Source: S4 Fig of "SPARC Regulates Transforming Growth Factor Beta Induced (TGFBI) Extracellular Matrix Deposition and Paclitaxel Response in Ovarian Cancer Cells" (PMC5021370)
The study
The authors grow human Met5A mesothelial cells for 7-10 days so that they lay down extracellular matrix (ECM), strip the cells off, and study how the secreted protein SPARC relates to another matrix protein, TGFBI, and how ovarian cancer cells behave on these matrices.

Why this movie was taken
It is one of a pair. Here human ovarian cancer SKOV3 cells are plated on cell-free ECM made by Met5A cells carrying SPARC shRNA (SPARC knocked down in the matrix-making cells, not in the filmed cells). The companion movie, S3, uses ECM from control-shRNA Met5A cells. SKOV3 cells stably express GFP, shown as white on black; the matrix itself is not labelled. Single panel, time-lapse epifluorescence, 10X objective. Images are stated to be taken every 2 min; the printed clock (hours:minutes) runs from 00:00 to 21:40, though only about half the frames are distinct. The paper's tracking analysis covers 10 h. No scale bar.

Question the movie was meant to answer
How do SKOV3 cells move, in distance and speed, on this matrix over time?

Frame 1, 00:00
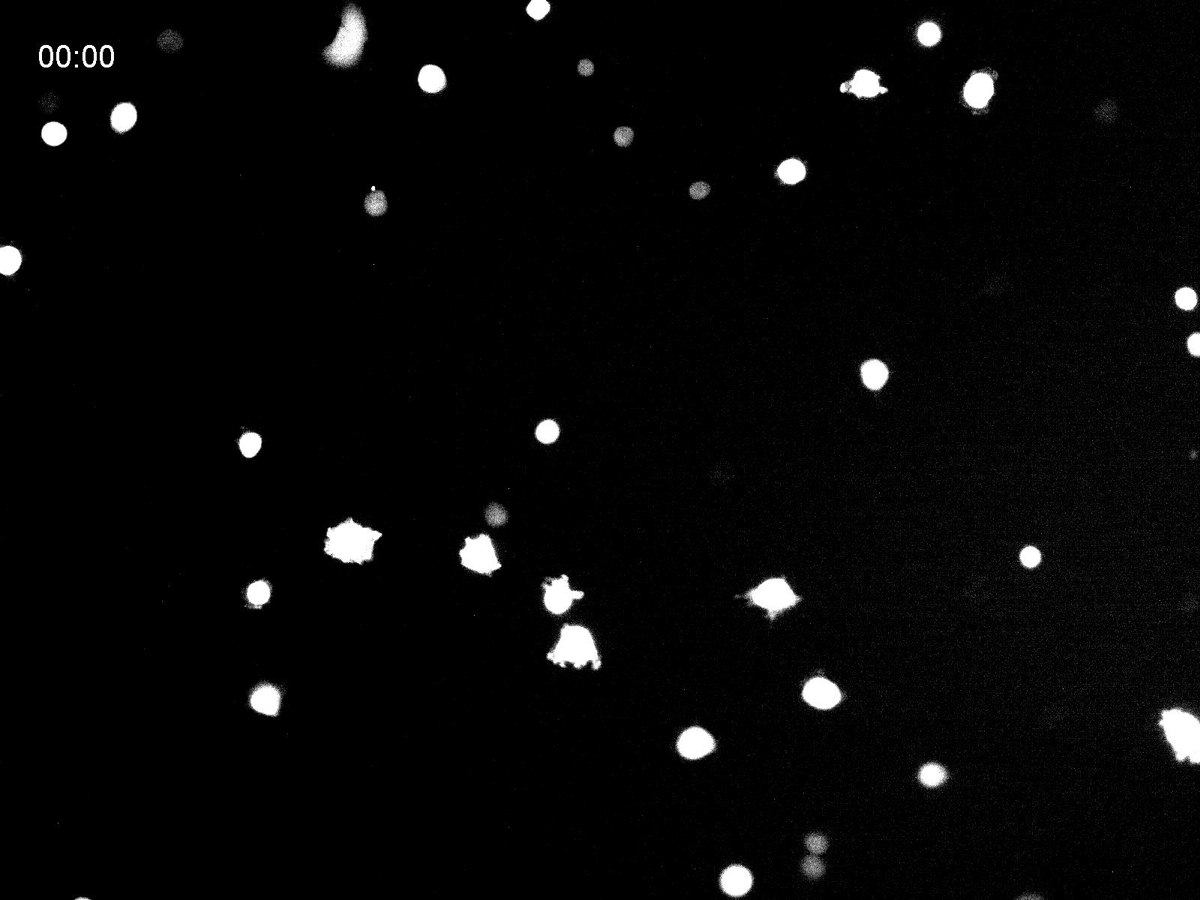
Ovarian cancer cells that reach the peritoneum must grip and crawl over matrix laid down by mesothelial cells, and this assay isolates that step: SKOV3 cells sit on Met5A-made ECM with the mesothelium removed. In adherent cells generally, integrins bind matrix ligands such as fibronectin, collagen and TGFBI, actin polymerisation pushes protrusions outward, and myosin pulls the body forward as rear adhesions release. SPARC is a matricellular protein that binds collagen and can tune cell-matrix adhesion. Because it was knocked down only in the matrix makers, any effect on SKOV3 movement should come through the matrix they left, perhaps through altered TGFBI; judging that needs the control movie.

The population is caught early in attachment. Most cells are still compact and round, so they have probably settled with little spreading. A minority have already engaged the matrix: several are broad with spiky margins all round, and one has a smooth dome opposite a wide, jagged edge, suggesting early front-rear polarity, though a still cannot show its direction of travel. Cells are mostly well separated, so early movement should depend mainly on matrix contact. The faint round cells may express less GFP or lie above focus, not yet attached.

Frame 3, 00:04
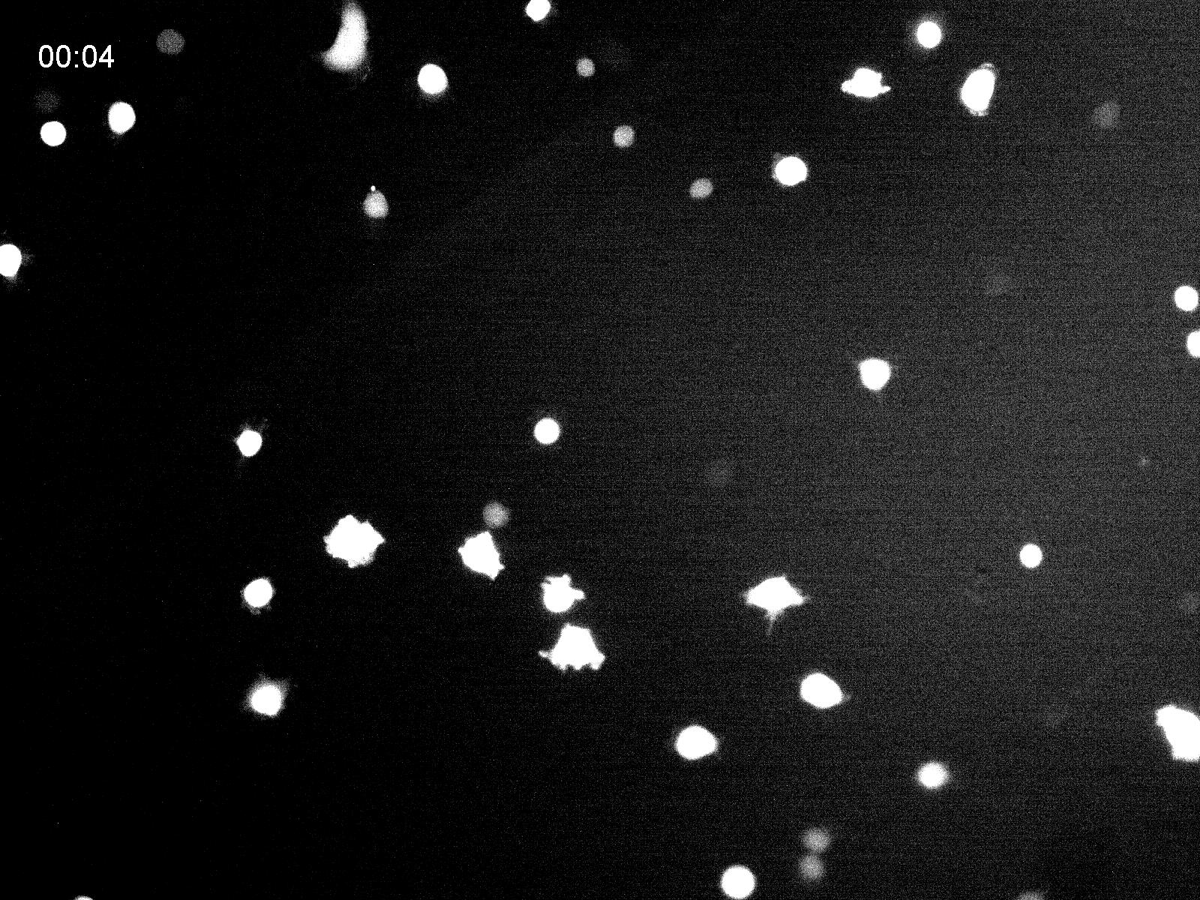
The SKOV3 cells are probing and spreading before they travel: within four minutes margins have changed shape while the cell bodies have stayed almost in place. The diamond-shaped spread cell has lengthened a thin process from its lower side, and the dome-shaped cell below the central pair has pushed out both corners of its wide edge, as though gripping more matrix sideways. One compact cell to the right of centre has become angular, with a flattened top, an early sign of spreading. Minutes are enough for actin-driven protrusion, whereas net displacement also needs new adhesions to hold and old ones to release. The thin process could instead be a retraction fibre, but the body has not clearly moved away from it.

Many compact cells remain round, so attachment is still uneven across the population. The overall brightening is an illumination or display change that also reveals dim margins, so the faint fringes around several cells are weak evidence of new lamellae.

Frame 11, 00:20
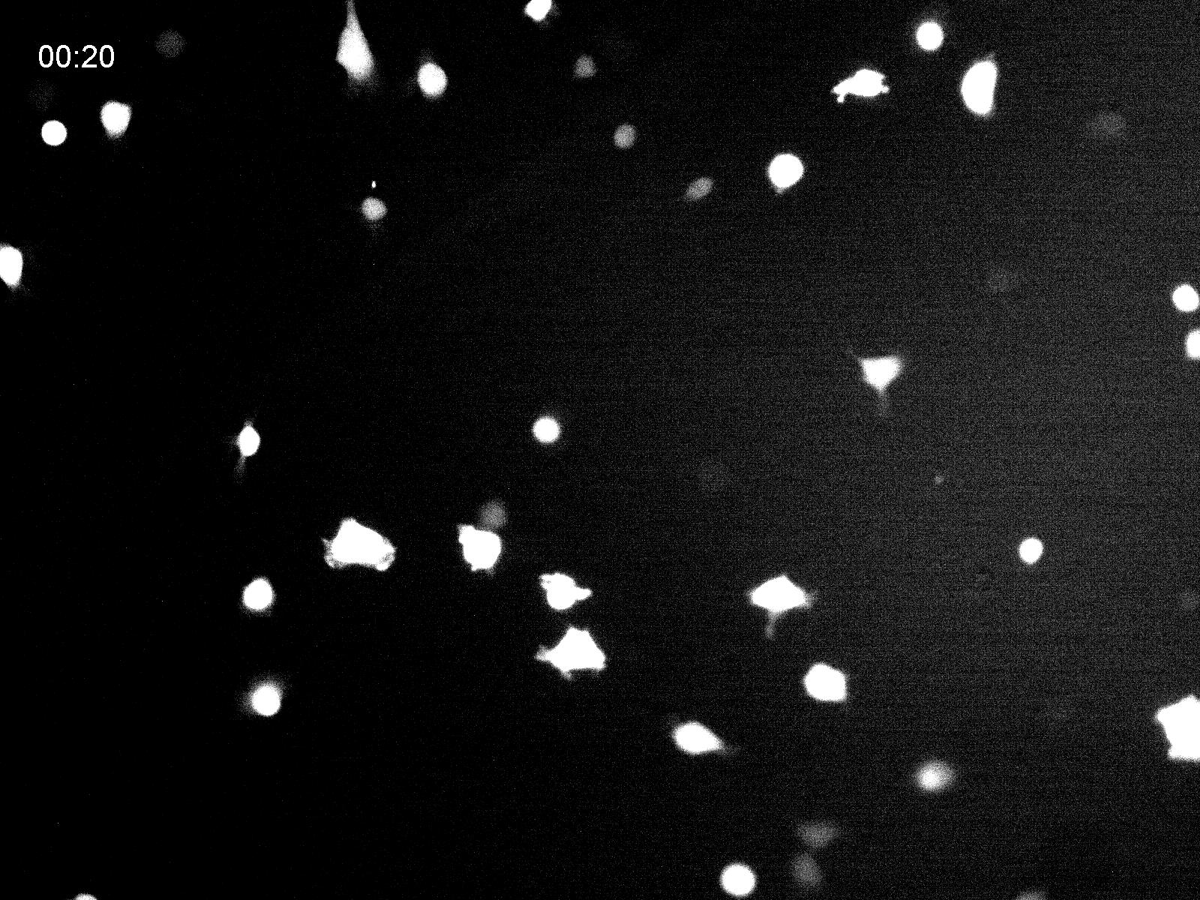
The attached SKOV3 cells are now converting all-round probing into a few favoured directions, mostly without moving away. The cell right of centre that had begun to flatten becomes a triangle over this interval, with a thin process drawn out below. A smooth oval cell in the lower middle tapers to a point on one side, and the tall cell at the top edge narrows at one end while its bulk shifts slightly toward the broad end, the best hint of a front-rear axis. Probably actin growth is concentrating at certain corners while myosin tension retracts the edges between them.

Polarity is still unstable. The dome-shaped cell has lost most of the teeth along its wide edge, weakening my earlier reading of that edge as a front, and its upper-left neighbour swaps a lower corner for a new upper knob. The diamond cell's process persists for 16 minutes with its body nearly still, suggesting an anchored extension. Several compact cells remain round, so engagement with the matrix is still uneven.

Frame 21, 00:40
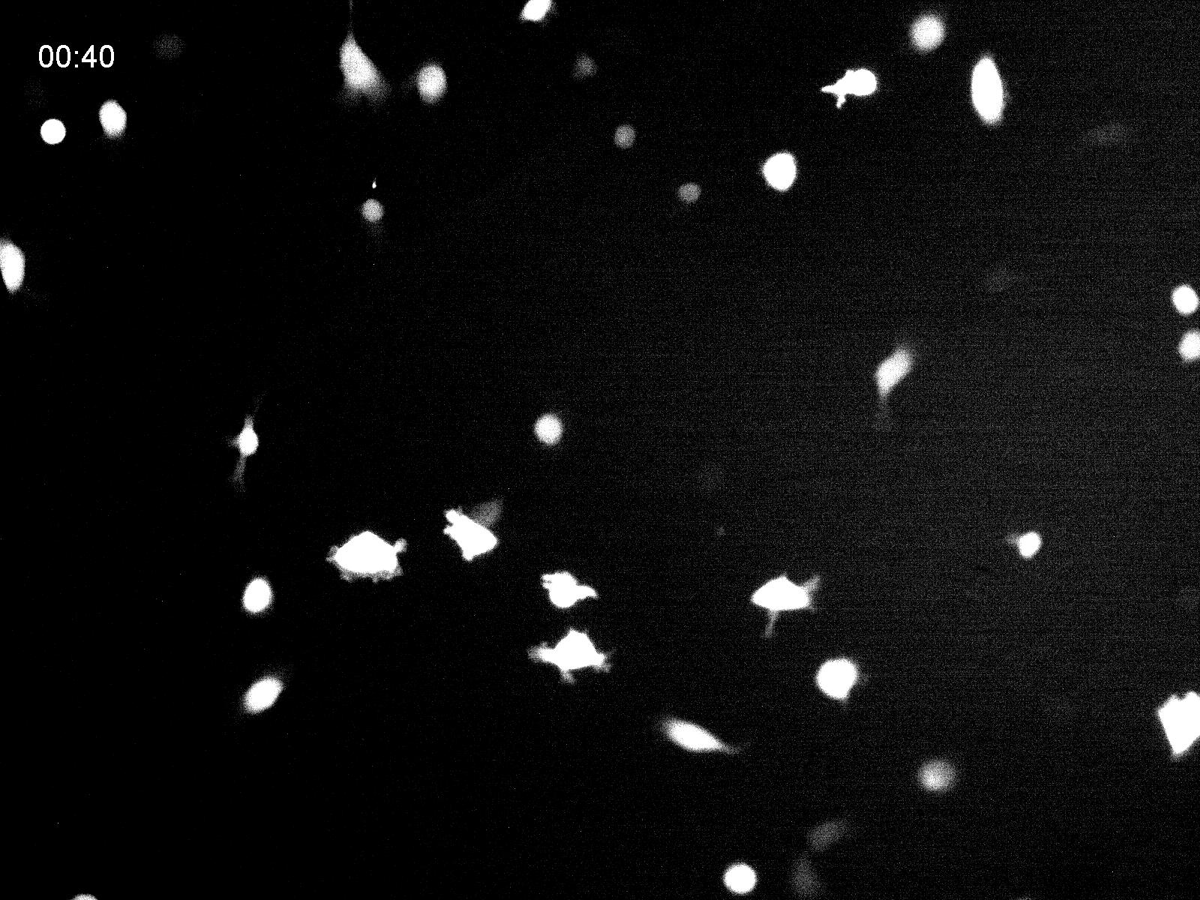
Several SKOV3 cells are now turning polarity into the first small movements, while others keep protruding in place. The tall cell at the top edge advances toward its broad, soft-edged end and leaves a thin process behind, which supports the front-rear axis suspected earlier. The triangular cell right of centre stretches into a spindle and shifts away from its lower process, and the smooth oval cell becomes a long spindle with a drawn-out tail. Probably a lamella is gripping matrix ahead while rear adhesions release more slowly.

Protrusion alone is not enough. The dome-shaped cell again extends both corners and small feet, but these opposing grips leave its body nearly still. The large jagged cell to its upper left puts up a thin spike and loses it within minutes, so that contact probably never held.

Engagement is spreading but reversible: a round cell at lower left becomes oval and one at far right sprouts a short process, while the angular cell below the diamond cell rounds up. The diamond cell's anchored process persists.

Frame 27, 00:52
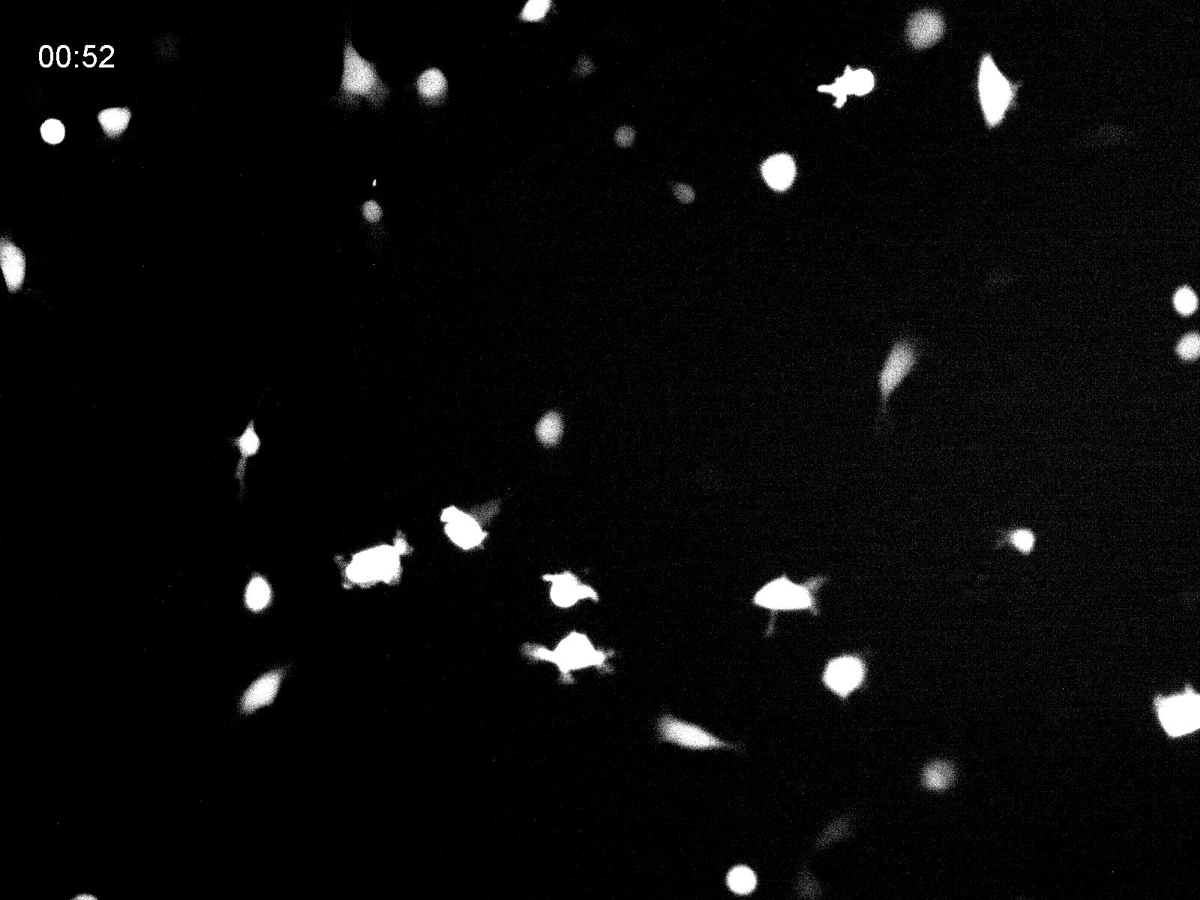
The SKOV3 cells are remodelling their grip on the matrix, and retraction now matters as much as protrusion. The large jagged cell at left loses its left point within four minutes and rounds into a dome; its body shifts slightly the other way, then it pushes out new left-hand projections while enlarging its upper-right knob. Probably an old adhesion gave way under myosin tension and actin growth resumed there. The cell at the right edge pulls in its lower point and shifts upward.

A few cells look more directional. The small far-right cell creeps steadily toward its short process, suggesting a leading protrusion, and the triangular cell has become a smoother spindle. The dome-shaped cell lengthens its left process without moving its body, so reach still exceeds traction.

Spreading continues: the lower-left oval cell tapers and the upper-right ellipse grows angular. The cell below the diamond cell stays compact with one lower corner, yet its body shifts slightly up and right, so clear spreading is not required for movement. The diamond cell stays anchored.

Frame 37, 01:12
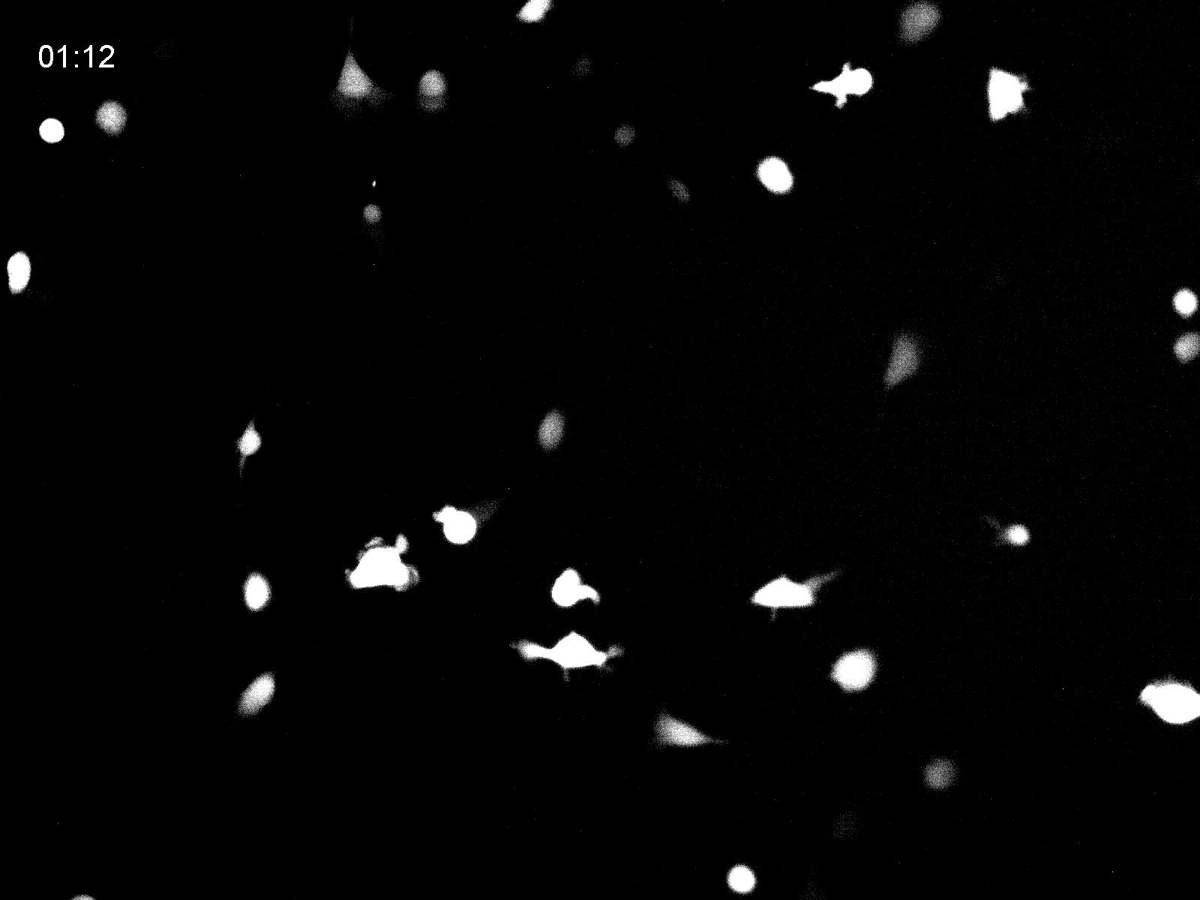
The SKOV3 cells are now releasing old grips while extending new ones, and in a few cells the two are coordinated enough to carry the body forward. The diamond cell gradually shortens its lower process while lengthening the upper-right one, so the contact I called anchored was reversible; its body has yet to follow. The lower-middle spindle advances toward its broad end as its tail shortens, and the former triangular cell widens at its upper end while its tail thins, both consistent with traction ahead and adhesion release behind. The small far-right cell keeps creeping toward its extending process.

Elsewhere retraction mainly reshapes cells. The upper-right ellipse loses its upper tip mostly between 00:56 and 01:04, and the right-edge cell rounds, then pushes out leftward. The dome-shaped cell sheds its small feet but stretches both ends, probably a balanced tug-of-war. The large jagged cell carries rounded lobes, possibly pressure-driven blebs. Rounding of the cell below the diamond cell shows spreading is still unstable; dimmer illumination makes lost faint margins unreliable.

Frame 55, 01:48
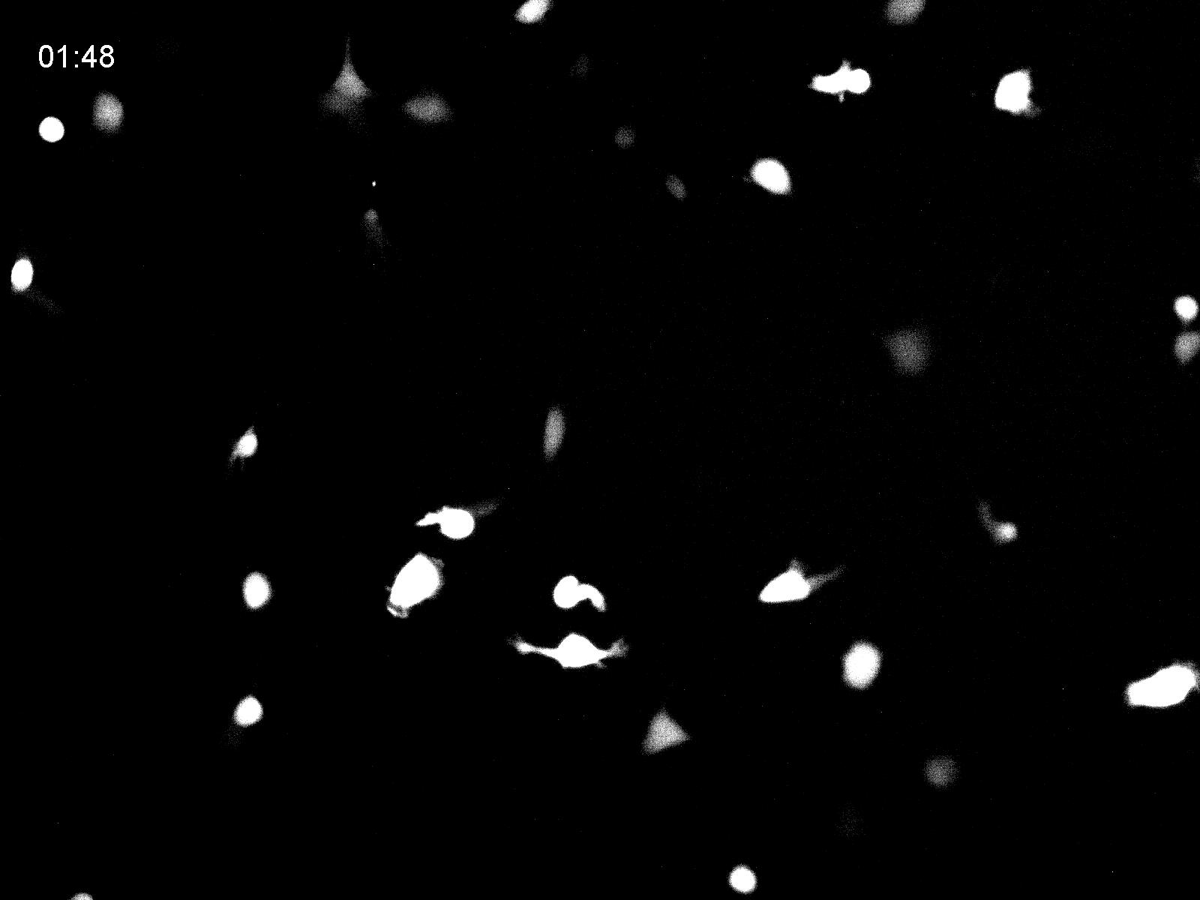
Whole-cell translocation is now following protrusion in several SKOV3 cells, though their front-rear axes remain short-lived. The round cell beside the tall top-edge cell shows the clearest sequence: a faint crescent, probably a thin lamella, widens below it, and by 01:44 to 01:48 the cell body has flowed in and flattened. The large jagged cell drops its left points, carries a lobed fringe on its right and upper-right sides, and shifts that way; the fringe then appears at its lower-left end, so this front did not last. Its lobes could be ruffles or blebs.

Rear release also resets polarity. The former triangular cell loses its thin tail around 01:28 and becomes a broad polygon, while the lower-middle spindle pulls in its tail, moves the other way and raises a new apex. The diamond cell loses its lower process and gains an upper peak, yet barely moves. The dome-shaped cell remains stalled between opposing processes, consistent with balanced traction. Fresh faint extensions on two compact cells show that engagement with the matrix is still spreading.

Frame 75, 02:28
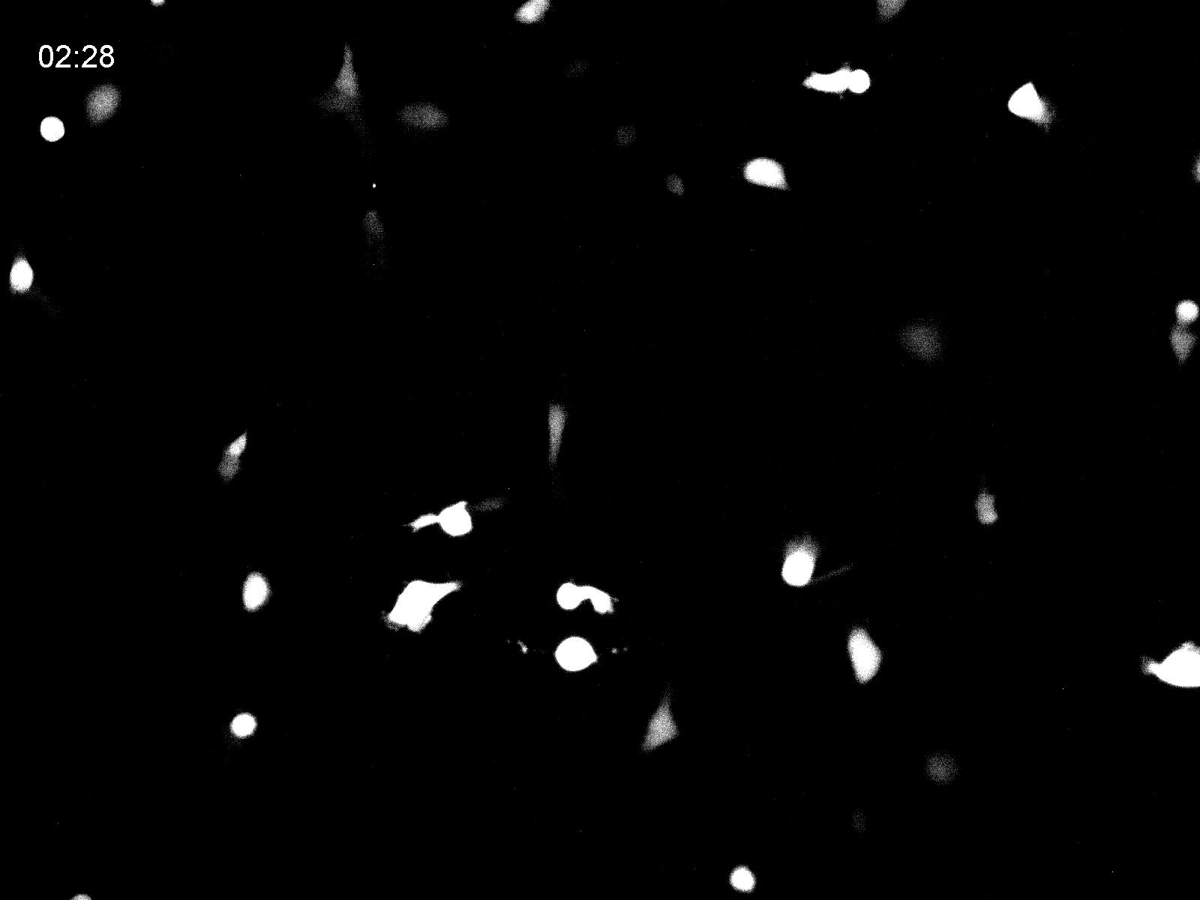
The dome-shaped cell ends its tug-of-war by giving up both sides at once, mostly between 01:52 and 02:08: its processes collapse and the body rounds almost in place. Small GFP-positive remnants stay where the tips had gripped, joined at first by faint threads, so those ends probably held the matrix while the arms between them thinned into retraction fibres. Near-symmetric rounding could be preparation for mitosis, but contractile detachment or early death would look similar; division would settle it.

Elsewhere, bodies follow protrusions. The diamond cell withdraws its lower-left end and moves toward a broad, dim fan that grows from its upper peak, while its upper-right process thins into a trailing thread; that process was not its lasting front. The small far-right cell flows into its own extension, and a compact cell at left sends out a widening lower-left lamella. The large jagged cell advances its lobed lower-left side while stretching a point at upper right, so it still pulls in two directions.

